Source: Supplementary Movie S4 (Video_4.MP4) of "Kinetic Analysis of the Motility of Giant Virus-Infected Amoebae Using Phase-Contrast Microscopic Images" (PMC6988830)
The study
The authors wrote a program, PKA3, that detects and tracks amoebae in ordinary phase-contrast time-lapse images, and used it to compare uninfected Acanthamoeba castellanii with cells infected by giant viruses of the family Marseilleviridae.

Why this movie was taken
It is the PKA3 analysis of amoebae infected with hokutovirus (M.O.I. 1) in a 96-well plate in PYG medium. Single panel, unlabelled phase contrast, 4x objective. Red outlines are detected particles (a single amoeba, several touching amoebae, or debris); blue lines are their tracks; small numbers are multiplicity, the program's estimate of cells per particle. The first frame has no overlay. Images were taken every 45 s for 36 h after infection; the movie seems to show about every sixth image (about 4.5 min apart, inferred). No clock or scale bar is printed; the field may be an enlarged crop.

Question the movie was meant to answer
How do the number, size, shape and movement of the amoebae behave over time after infection?

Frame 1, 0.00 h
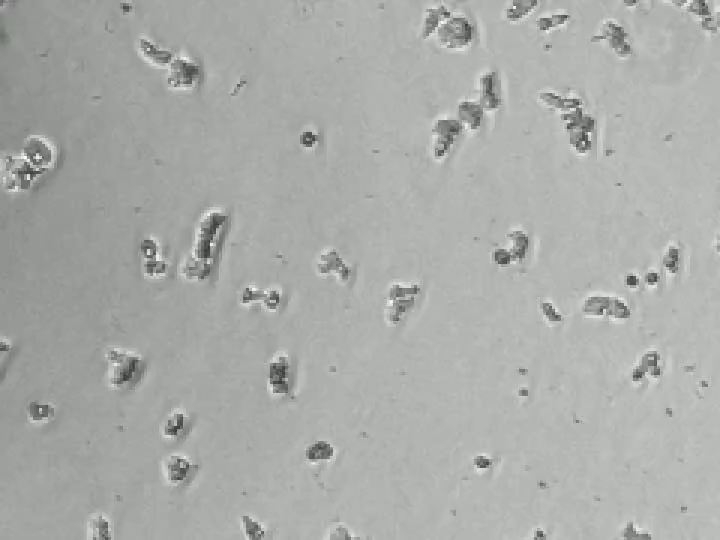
The system is a sparse population of *Acanthamoeba castellanii* trophozoites crawling on the floor of a well in nutrient medium, just after hokutovirus was added. Each amoeba is a single cell that moves by polymerising actin at its front and contracting its rear with myosin. It feeds by phagocytosis and macropinocytosis and pumps out water with a contractile vacuole. From other work, marseilleviruses exploit this uptake to enter, build a factory in the cytoplasm and round up the host. In one time-lapse study, marseillevirus left its host in large vesicles, with no apparent bursting (PMC9769910), so lysis need not be the endpoint. The virions are far too small to see here, so infection must be read from cell number, shape and movement. At an M.O.I. of 1, random uptake should leave roughly a third of the cells uninfected at first, so the population will probably respond unevenly, with released virus able to infect the remainder.

At this moment the amoebae look like an adherent, largely healthy population. Most are elongated, lobed or irregular, as expected of cells spread on a surface and extending protrusions, and some contain pale spots that are probably vacuoles. Many stand alone, while others touch in pairs or short chains, which is why the program must estimate multiplicity. A few small, dark, round bodies may be poorly attached cells or cysts. This single frame cannot show motility, and nothing yet identifies which cells are infected.

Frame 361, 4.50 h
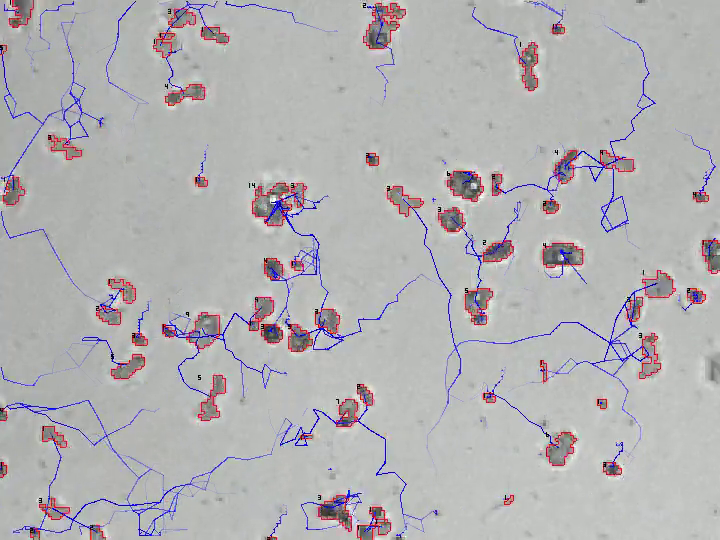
The amoebae are still crawling vigorously 4.5 h in, so infection has not yet stopped the population's actin-driven movement. Many lobed or elongated cells trail paths many body lengths long, some fairly straight and others looping, as expected when a cell keeps one leading front for a while and then turns. Cells repeatedly meet and part, so most groupings look like temporary contacts, though crossing tracks and changing multiplicities make individual identities uncertain.

The small compact bodies behave differently. From about 1.5 h most slide along short, nearly parallel paths at roughly six rounded-cell diameters per hour, while the specks on the floor stay fixed. The field itself is therefore not drifting. These bodies are probably unattached cysts, rounded cells or debris carried by a slow current, which spread amoebae resist because they grip the floor. Several larger bodies now look darker and more rounded. They could be early infected cells, cells preparing to divide or tight contacts.

There is no obvious loss of cells. In other work, marseillevirus factories form within hours, so replication is probably under way in some cells that still crawl.

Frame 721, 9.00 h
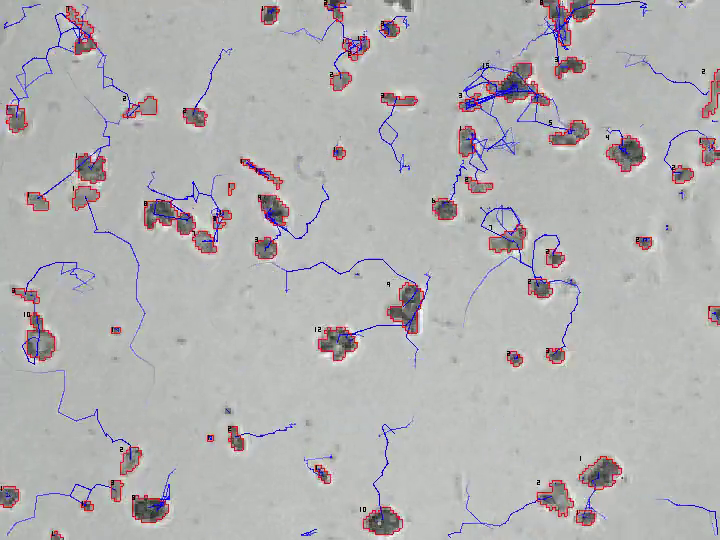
The population is losing motility, but unevenly. From about 6 h, and clearly by 7.5 to 8.25 h, more amoebae have become compact and round, with tracks collapsed to a dot, while others still crawl along long paths. At 9 h fewer tracks run far, yet some still cross open floor, so the crawling machinery persists in part of the population. A mix like this fits an M.O.I. of 1, with the rounded cells probably infected and failing to maintain adhesion and a leading front. Division or encystment could also round a cell, and nothing here marks infection.

Dark, lumpy bodies are prominent by 9 h, several apparently made of cells pressed together. Hokutovirus-infected amoebae are reported to aggregate, so these may be early clumps, but similar bodies existed at 4.5 h and some could still separate. The multiplicities cannot settle this, since bodies of similar size carry very different numbers. No clear drop in cell number suggests that widespread lysis has not begun.

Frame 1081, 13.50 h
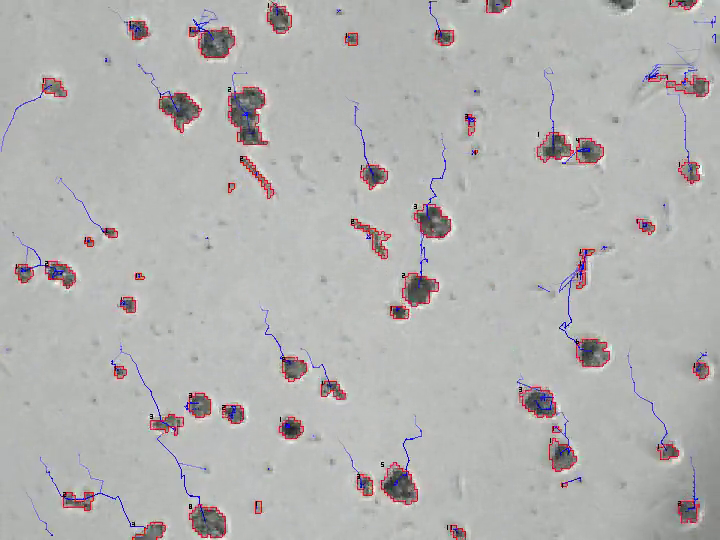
The amoebae are losing their grip on the floor of the well, and independent crawling is giving way to transport in a shared direction. From about 9.75 h, rounded cells and dark multicellular clumps leave long, nearly parallel tracks, where earlier paths looped and crossed. Roughly half of the compact cells, and the thin debris-like rods, stay fixed meanwhile, so the whole image is not drifting. The heading is broadly the one that small unattached bodies already took from about 1.5 h, when spread amoebae crawled every way. The simplest reading is that a slow current was present early and that amoebae join it as they detach, rolling or being carried. Directed crawling is not excluded, but independent cells would rarely all choose one heading.

Few spread, lobed cells remain, which suggests that infection has weakened adhesion and actin-driven protrusion. In other work, marseillevirus depolymerises the host's actin filaments (PMC9769910), which would do both. Compact clumps persist while moving, supporting true cell–cell adhesion. In other work, such bunches include uninfected amoebae, which could aid viral spread. Cells enter and leave this field, so counts cannot reveal lysis.

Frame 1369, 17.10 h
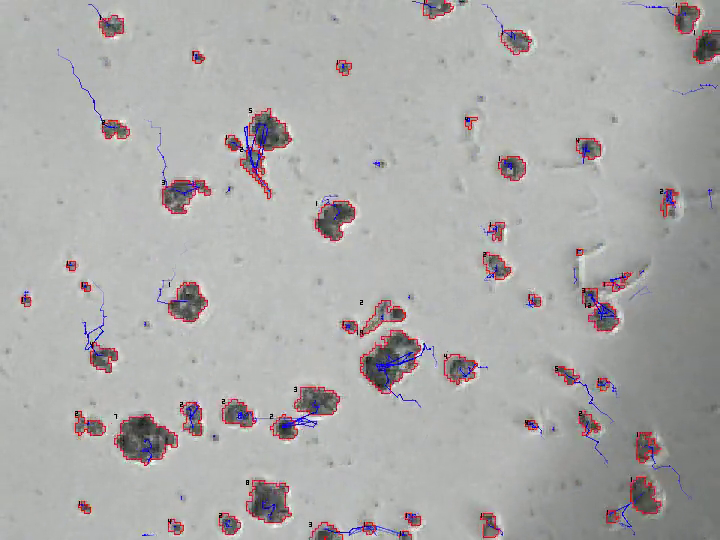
The infected amoebae are becoming a population of clumps that still have little independent movement. Until about 16.5 h, loose cells and clumps keep travelling along nearly parallel paths. By 17.1 h these paths have shortened, and bodies on one side of the field have reversed heading while others keep the old one. Such a regional turn favours passive transport by a changing, perhaps swirling, current over directed crawling. One dark round cell stays almost in place throughout as clumps drift up against it, so it probably remains anchored.

Larger dark clumps are more prominent by 16.5 to 17.1 h, with lumpy outlines showing cells packed together. Transport probably raises the collision rate, and sticky surfaces make contacts last, although some large clumps may simply have drifted in. In other work, galactose inhibits this bunching, suggesting lectin-like sugar recognition between cells. Zigzags beside the fixed rods are mostly tracks switching between touching objects, not motility. Many intact bodies remain, so mass lysis is not evident.

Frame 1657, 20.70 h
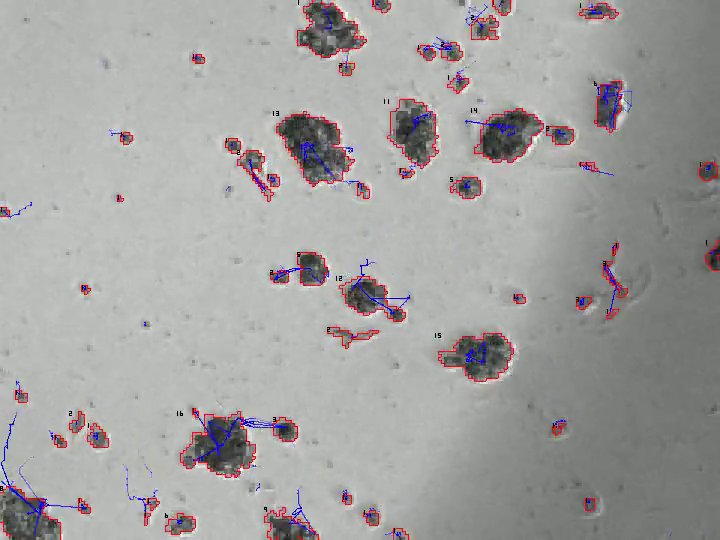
The infected population is consolidating into larger clumps: at 17.1 h a few big aggregates lay among many loose cells and small groups, whereas by 20.7 h several compact masses stand on emptier floor. Their lumpy outlines persist as they move, so the cells are probably adhering at their surfaces without merging into one body. A two-lobed mass at 20.1 h remains joined at 20.7 h, a likely case of clumps coalescing, although large clumps also arrive from outside the field.

Contact does not guarantee capture. The anchored round cell has large clumps beside it at 19.5 and 20.1 h, yet at 20.7 h it sits separately next to another one. It may lack the sticky surface, or grip the floor too firmly to be pulled in.

Fewer loose cells therefore probably reflects aggregation and transport more than lysis. Tracks look shorter, but merging and switching identities break them, and the spreading shade may hide faint cells. Packed cells could pass released virus to uninfected neighbours over very short distances.

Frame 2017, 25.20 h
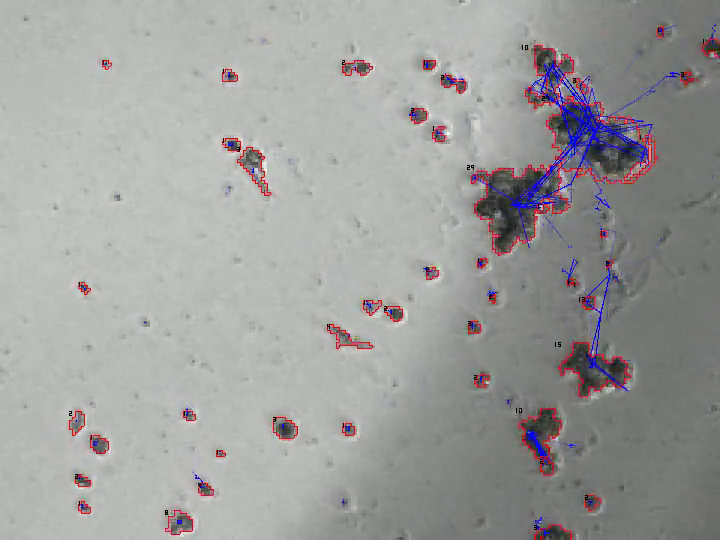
The system is separating into two populations: aggregates that keep travelling and regrouping, and isolated cells that stay put. From 22 to 25 h nearly all large clumps move, at around three rounded-cell diameters per hour, but only about a quarter of the small bodies do. The clumps drift toward the shaded side, so by 25.2 h the opposite floor holds mostly small cells. In the uncropped movie of the same well, the middle of the well empties and clumps gather in an arc nearer the wall. Since the anchored round cell and its neighbours do not follow the clumps, the whole image is not shifting. A tall, weakly attached clump probably catches more flow than a flat, gripping cell. The alternative is that clumps walk: other workers suggest that hokutovirus bunches move using their unrounded members (PMC7966940).

One aggregate stays cohesive but changes form as it drifts, from angular at 22.95 h to elongated, then compact at 24.45 h and lobed at 25.2 h. Its cells may be sliding past one another, or the mass may be tumbling and gaining or losing members. It now lies against neighbouring clumps, perhaps beginning to join them; the star-shaped tracks there are mostly identity switching.

The isolated cells may be uninfected, encysted or dead. Clump departure explains the emptier floor without requiring lysis.

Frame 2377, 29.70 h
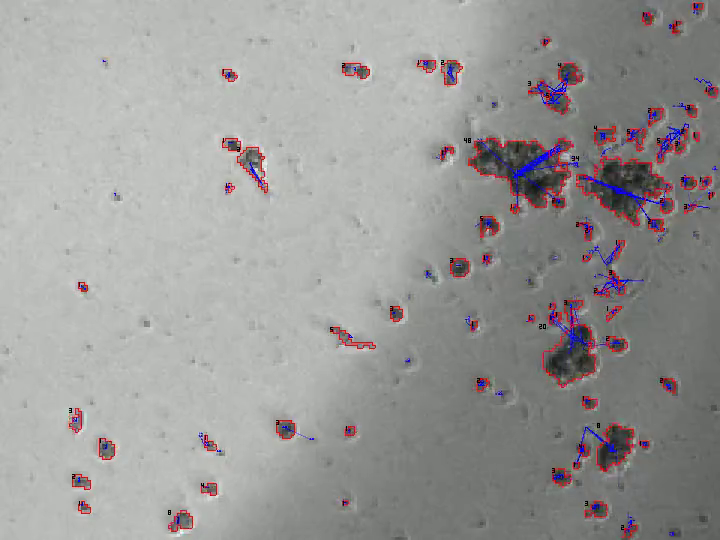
The large aggregates have mostly stopped travelling and now rearrange in place, and they are beginning to shed cells. The two big masses that lay against each other at 25.2 h are apart by 25.95 h, and remain distinct at 29.7 h. One turns compact, then two-lobed by 28.95 h and elongated by 29.7 h, within roughly the same area. Slow current could still rock or tumble it, but cells crawling over one another would also do this, so some clumped amoebae may retain actin-driven movement.

Adhesion looks reversible at the margins. A round body lies at 28.2 h where this clump's tip had been at 27.45 h, and a side lobe stands alone by 28.95 h. Both then barely move, so gripping cells were probably left behind as the mass shifted. From about 28 h the neighbouring clump loosens on one side, and a trail of separate round cells lies beside it by 29.7 h. The uncropped movie of the same well, which has no outlines, shows these free bodies increasing around the clumps as the dense clump area falls. Shedding is therefore the likely main source, although some arrive from outside.

Most isolated cells on the emptier floor keep their places. The clumps remain dense and granular, so wholesale lysis is not evident.

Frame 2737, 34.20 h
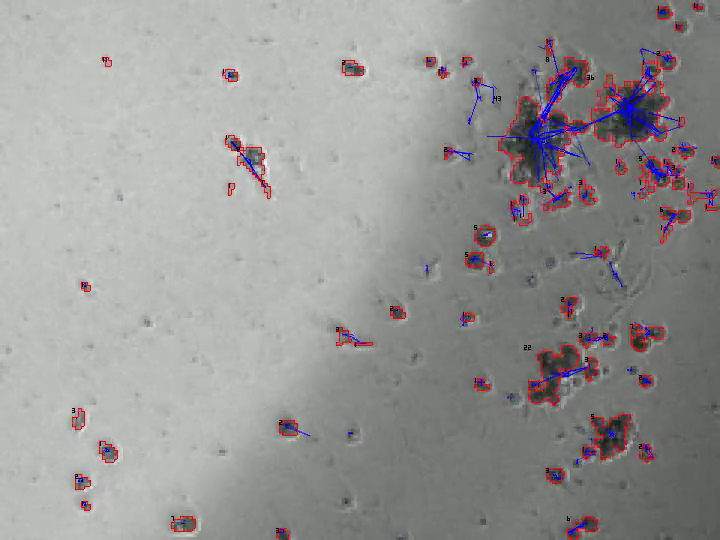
The large aggregates are partly breaking up: they reshape without fusing and leave a growing halo of separate round cells. From 29.7 to 34.2 h the dense clumps lose roughly a fifth of their combined area, while free bodies around them increase by about a quarter. The lower large clump shows this best. It is compact at 30.45 h, then opens into lobes; between about 31.5 and 33 h a string of round cells separates from its flank, and by 34.2 h it is ragged. Some cells may also have drifted in, but the local losses and gains match. In other work, hokutovirus bunches had collapsed and dispersed as rounded cells by 48 h (PMC7966940), so this may be an early stage of that.

Contacts between small bodies are also reversible: two round ones approach, touch at 31.95 h and are apart by 32.7 h. Since clumps and small bodies move in different directions while most isolated cells stay put, a single uniform current cannot explain everything. Residual crawling may contribute, but local flow could too. The star-shaped tracks are mostly identity switching.

Pale, granular patches recur beside the big clumps. They could be flattened survivors, out-of-focus cells or remains of lysed ones; dense cores persist, so mass lysis is still not shown.

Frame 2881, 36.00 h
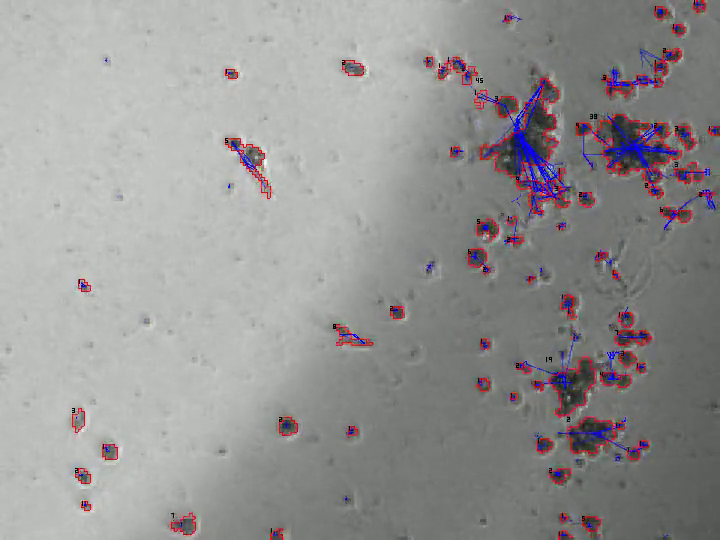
The aggregates end the movie as loose, actively reshaping cores inside a halo of shed round cells: still bound, but partly dispersed. The largest clump stretches, becomes two-lobed by 35.4 h and shifts its bulk into the lower lobe by 35.7 h. At 35.6 h a thin strand of cells links it to its neighbour, and a few minutes later the strand has parted, so even the two big masses touch without fusing. The two round bodies just below hardly move, so a strong general current is unlikely. Amoebae crawling over one another is now the likelier cause, though local rocking remains possible.

The neighbouring clump has pulled back from a row of small bodies that stays where its upper edge had been; they were probably left behind. A pale, granular patch persists below the largest clump and could be flattened cells or cell remains.

Overall, infection coincides with a change from independent crawling to rounded cells and adhesive clumps, which then begin to release single rounded cells. Dense cores and intact-looking isolated cells persist, so mass lysis is not evident here, although phase contrast cannot show viability or which cells carry virus.

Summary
*Acanthamoeba* crawls by actin-driven protrusion coupled to adhesion. Hokutovirus presumably enters by uptake and replicates in the cytoplasm, unseen here. At 0 h the cells were mostly spread or irregular, alone or in small contacts, and by 4.5 h they were crawling along long, winding paths, while small unattached bodies slid in one direction over a fixed floor. From about 6 to 9 h, more cells rounded and stopped while others kept moving, as expected if infection is uneven at M.O.I. 1. From about 9.75 h to at least 16.5 h, rounded cells and clumps travelled along nearly parallel paths, probably joining that slow current as their grip weakened. Collisions between sticky cells then probably built the larger clumps, prominent by 20.7 h. By 25.2 h the clumps had moved toward one side, leaving isolated, stationary cells behind. From about 26 h the aggregates mostly stayed in place and reshaped without visibly fusing. From about 28 to 36 h they also shed single round cells, so the dense clumps shrank while free bodies multiplied around them. Mass lysis was not evident, though viability is unknown; in other work marseillevirus leaves its host without bursting (PMC9769910).

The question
The movie answers this largely for shape, size and movement. Shape and grouping change most clearly: spread cells (0 h) give way to rounded cells and small clumps (9 h), then large aggregates (20.7 h), then shrinking clumps with a halo of round cells (29.7 to 36 h). Particle size therefore grows through clustering, not through growth of single amoebae, and later falls as clumps leave or loosen. Movement shifts from looping, independent crawling (4.5 h) to mixed motility (9 h), shared transport (13.5 h) and local rearrangement (29.7 to 36 h). Long tracks after 9.75 h do not prove motility, and late star-shaped tracks mostly reflect switched identities. Cell number remains unresolved because cells cross the field edges, clumps hide members and multiplicities are inconsistent.

The paper's companion movies point to infection as the cause. Uninfected amoebae stay spread and keep crawling along winding paths throughout, with no large clumps. Amoebae infected with kyotovirus, a relative, also round up and stop, but later and mostly in place as single cells or small groups. Rounding thus goes with infection, and large clumps with hokutovirus, although each condition is shown in only one well and field.

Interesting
Clumps relocated between about 20 and 25 h while isolated cells kept their places. Infection may weaken anchorage to the floor while strengthening cell–cell adhesion. A current seems to have carried unattached bodies from about 1.5 h, so the change that sets amoebae moving together at 10 h may be lost grip rather than new flow. I am fairly sure of the separation, but less of its cause, since others suggest bunches move using unrounded cells (PMC7966940). Controlled flow over infected and uninfected cells, with adhesion measured, would test it.

Late aggregates changed outline within minutes while nearby round bodies barely moved (35.1 to 36 h), and a strand of cells briefly linked two of them. Some clumped amoebae may still crawl, perhaps uninfected ones recruited by infected neighbours. Confidence is moderate, since local rocking could contribute. Labelling uninfected cells before mixing, imaging at higher magnification and inhibiting actin would distinguish these.

Clump adhesion seems to be temporary. Round cells leave the aggregates from about 28 h, before the collapse into dispersed rounded cells reported by 48 h (PMC7966940). I am confident of the shedding, but not whether the cells stop being sticky, die or lose their active neighbours. A viability dye, viral-DNA labelling and a longer recording would test this, and would also identify the isolated cells that never joined a clump.

